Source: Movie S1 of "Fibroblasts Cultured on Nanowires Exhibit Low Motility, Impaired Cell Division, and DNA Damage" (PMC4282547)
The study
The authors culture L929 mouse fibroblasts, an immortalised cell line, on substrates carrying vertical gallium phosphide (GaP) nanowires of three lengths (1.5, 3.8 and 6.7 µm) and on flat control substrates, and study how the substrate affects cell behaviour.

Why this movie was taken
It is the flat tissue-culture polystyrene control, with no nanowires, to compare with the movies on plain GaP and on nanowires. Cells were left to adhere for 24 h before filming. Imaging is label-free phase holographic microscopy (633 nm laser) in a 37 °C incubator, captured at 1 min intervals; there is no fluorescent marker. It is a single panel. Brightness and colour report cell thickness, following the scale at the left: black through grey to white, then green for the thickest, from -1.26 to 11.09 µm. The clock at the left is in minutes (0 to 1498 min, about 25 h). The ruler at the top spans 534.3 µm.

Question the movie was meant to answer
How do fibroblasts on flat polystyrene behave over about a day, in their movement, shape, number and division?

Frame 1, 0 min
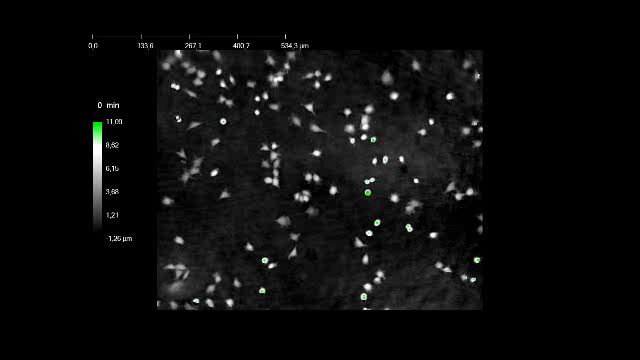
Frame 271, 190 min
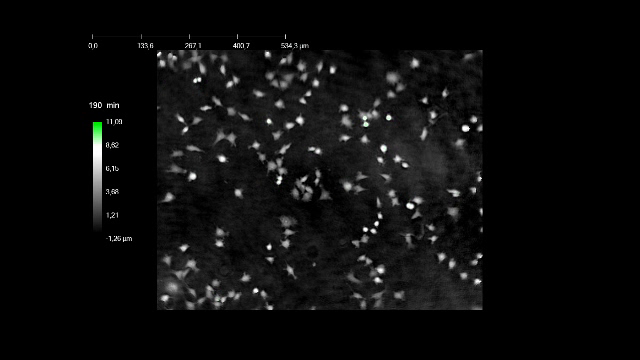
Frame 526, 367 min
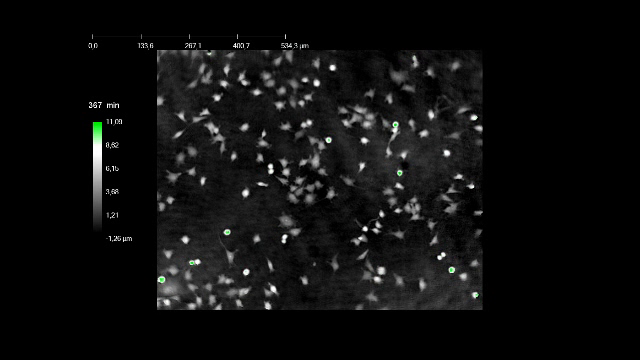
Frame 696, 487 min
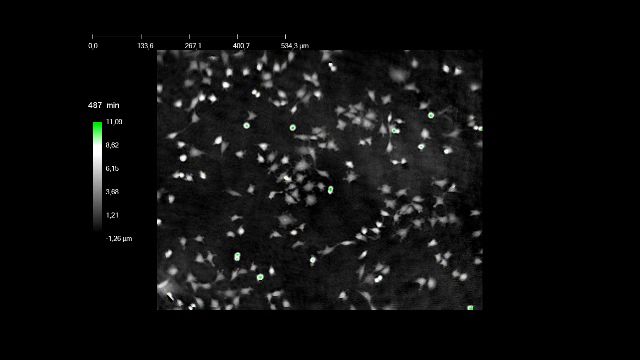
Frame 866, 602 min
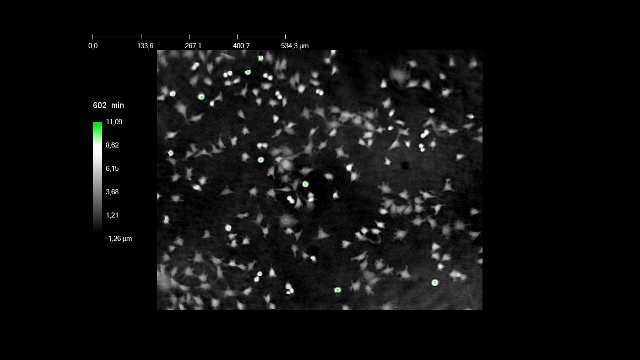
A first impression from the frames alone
The largest cells wait many hours before rounding while ordinary neighbours multiply. Seen: a diffuse, broad patch at the upper right is present from the first frames and rounds only at about 1204 min, becoming two tall bodies by 1234. A broad flat cell below the cluster is recognisable from the start and rounds only at about 850-863 min. The central-cluster giant and the lower-left giant first become very tall at about 806 and 680 min. Over the same period the whole population grows with an apparent doubling time near 15 h. Inference: giants may be a slow-cycling, probably polyploid subpopulation that can still divide in two, perhaps by clustering extra centrosomes. The background mentions no such subpopulation on plain plastic, and it would affect comparisons with nanowire substrates.

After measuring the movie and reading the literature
One giant fibroblast traced to a failed division
Of four oversized mouse fibroblasts picked out on plain plastic, one clearly waited far longer than 29 ordinary cells before dividing, while another seems to have formed during the movie when a cell pinched nearly in two and re-merged, then rounded again after a normal interval of about 11 h, so a slow-cycling class of giants is not shown.

Not tested: continuous tracking of the central giant between frames 529 and 1141, the ploidy of any cell, and the delay in any other movie. The call budget is spent, and Fig 2 and the Methods of the source paper stay unread.

A few cells are far larger than their neighbours. The upper-right and below-cluster cells cover about twice the median area at the start and grow to about three times it. The upper-right cell rounds as one clean body of 62-65 px, against 26-42 px in 21 ordinary mitoses. The other giants touch neighbours or lie in haze when rounded, so their sizes are less certain.

Only one of the four named giants is clearly late. Of 30 isolated ordinary cells, 29 first divided within 606 min, and about 15 repeat divisions were roughly 625-900 min apart. The upper-right giant divides after about 1230 min. The below-cluster giant, at about 875 min, is at the edge. The lower-left giant breaks up at about 721-735 min in a corner too poor to judge. Size alone does not predict waiting: several other large cells divided within about six hours. Late events from the automatic scorer were not all checked.

The central giant has a different history. One of the 30 cells rounded at about 115 min, pinched into two at 143-154 min, re-merged and spread as one broad cell. It was tracked to frame 529, then followed by eye into the cluster, where the giant rounds at about 805 min and becomes about three bodies by 836-850. If the link holds, which I put at 75%, it took about 690 min between divisions, an ordinary time. Against it, the starting cell was already heavy (301 against a median of 195) and at the top of the ordinary rounded size.

So the movie shows one failed division and one late large cell. Polyploidy and centrosome clustering are inferences, and four cells chosen by eye cannot make a slow-cycling class. Cells that divide late also have longer to grow and be noticed. Large cells that round and fragment occur in both other movies inspected, plain GaP and short nanowires.

The nearest paper is the source itself: Fig 4b shows this sequence on long nanowires, and the text gives 0.1% multinuclear cells on polystyrene. Fig 5a and 5b contain what look like unmarked large cells. Cytokinesis regression followed by multipolar division is also published after chrysotile. What remains is one example on the control substrate.

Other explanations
(1) Slow-cycling polyploid subpopulation: 1 of 4 clearly late, 1 of 4 at the edge; against, central about 690 min, other large cells divide within about 6 h, no ploidy label, giants chosen by eye. 15-20%. (2) Selection: a cell that does not divide keeps growing and spreading and is noticed; UR and below grew from about 2x to about 3x the median area. Contributes, about 50%, not exclusive. (3) Overlap or haze: rejected for UR, unlikely for below and central (touching neighbours when rounded), open for LL. (4) Re-fusion of sisters, or an identity swap in the cluster, for the central giant: 25% together; the two bodies are never seen apart at 2.8 um/px. (5) Centrosome clustering: untestable; UR gives two unequal bodies, central about three.

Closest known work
Nearest, opened: PMC4282547 (the source), Fig 4b: same sequence, aborted division to large cell to multi-way division, on long nanowires. PMC4891019 (opened, passages): cytokinesis regression after chrysotile, then multipolar mitosis with 2-4 daughters in RPE-1 and LC-HK2. PMC5438690 (opened, passages): failed cytokinesis gives binucleated cells in spheroids, with a lower binucleate rate in 2D plastic. PMC4160194 (search summary only): holographic phase volume of arrested L929. PMC2669054 (search summary only): acytokinetic division in untreated sarcoma lines by live video. Left as new: one filmed instance on the paper's own polystyrene control, and one unusually late large cell.

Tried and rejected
Automatic mitosis detection gave false and missed events, so I scored by eye. Daughter tracking gave 12 tracks; one (180) dropped as a likely identity swap. First UR crop missed the cell, redone in a check. The size screen across movies is confounded by height scale and background, and in Movie 2 by tall spread cells, so no rates are drawn from it. Drift (a few px in all) and 36 duplicated frames of 537 do not explain the result.

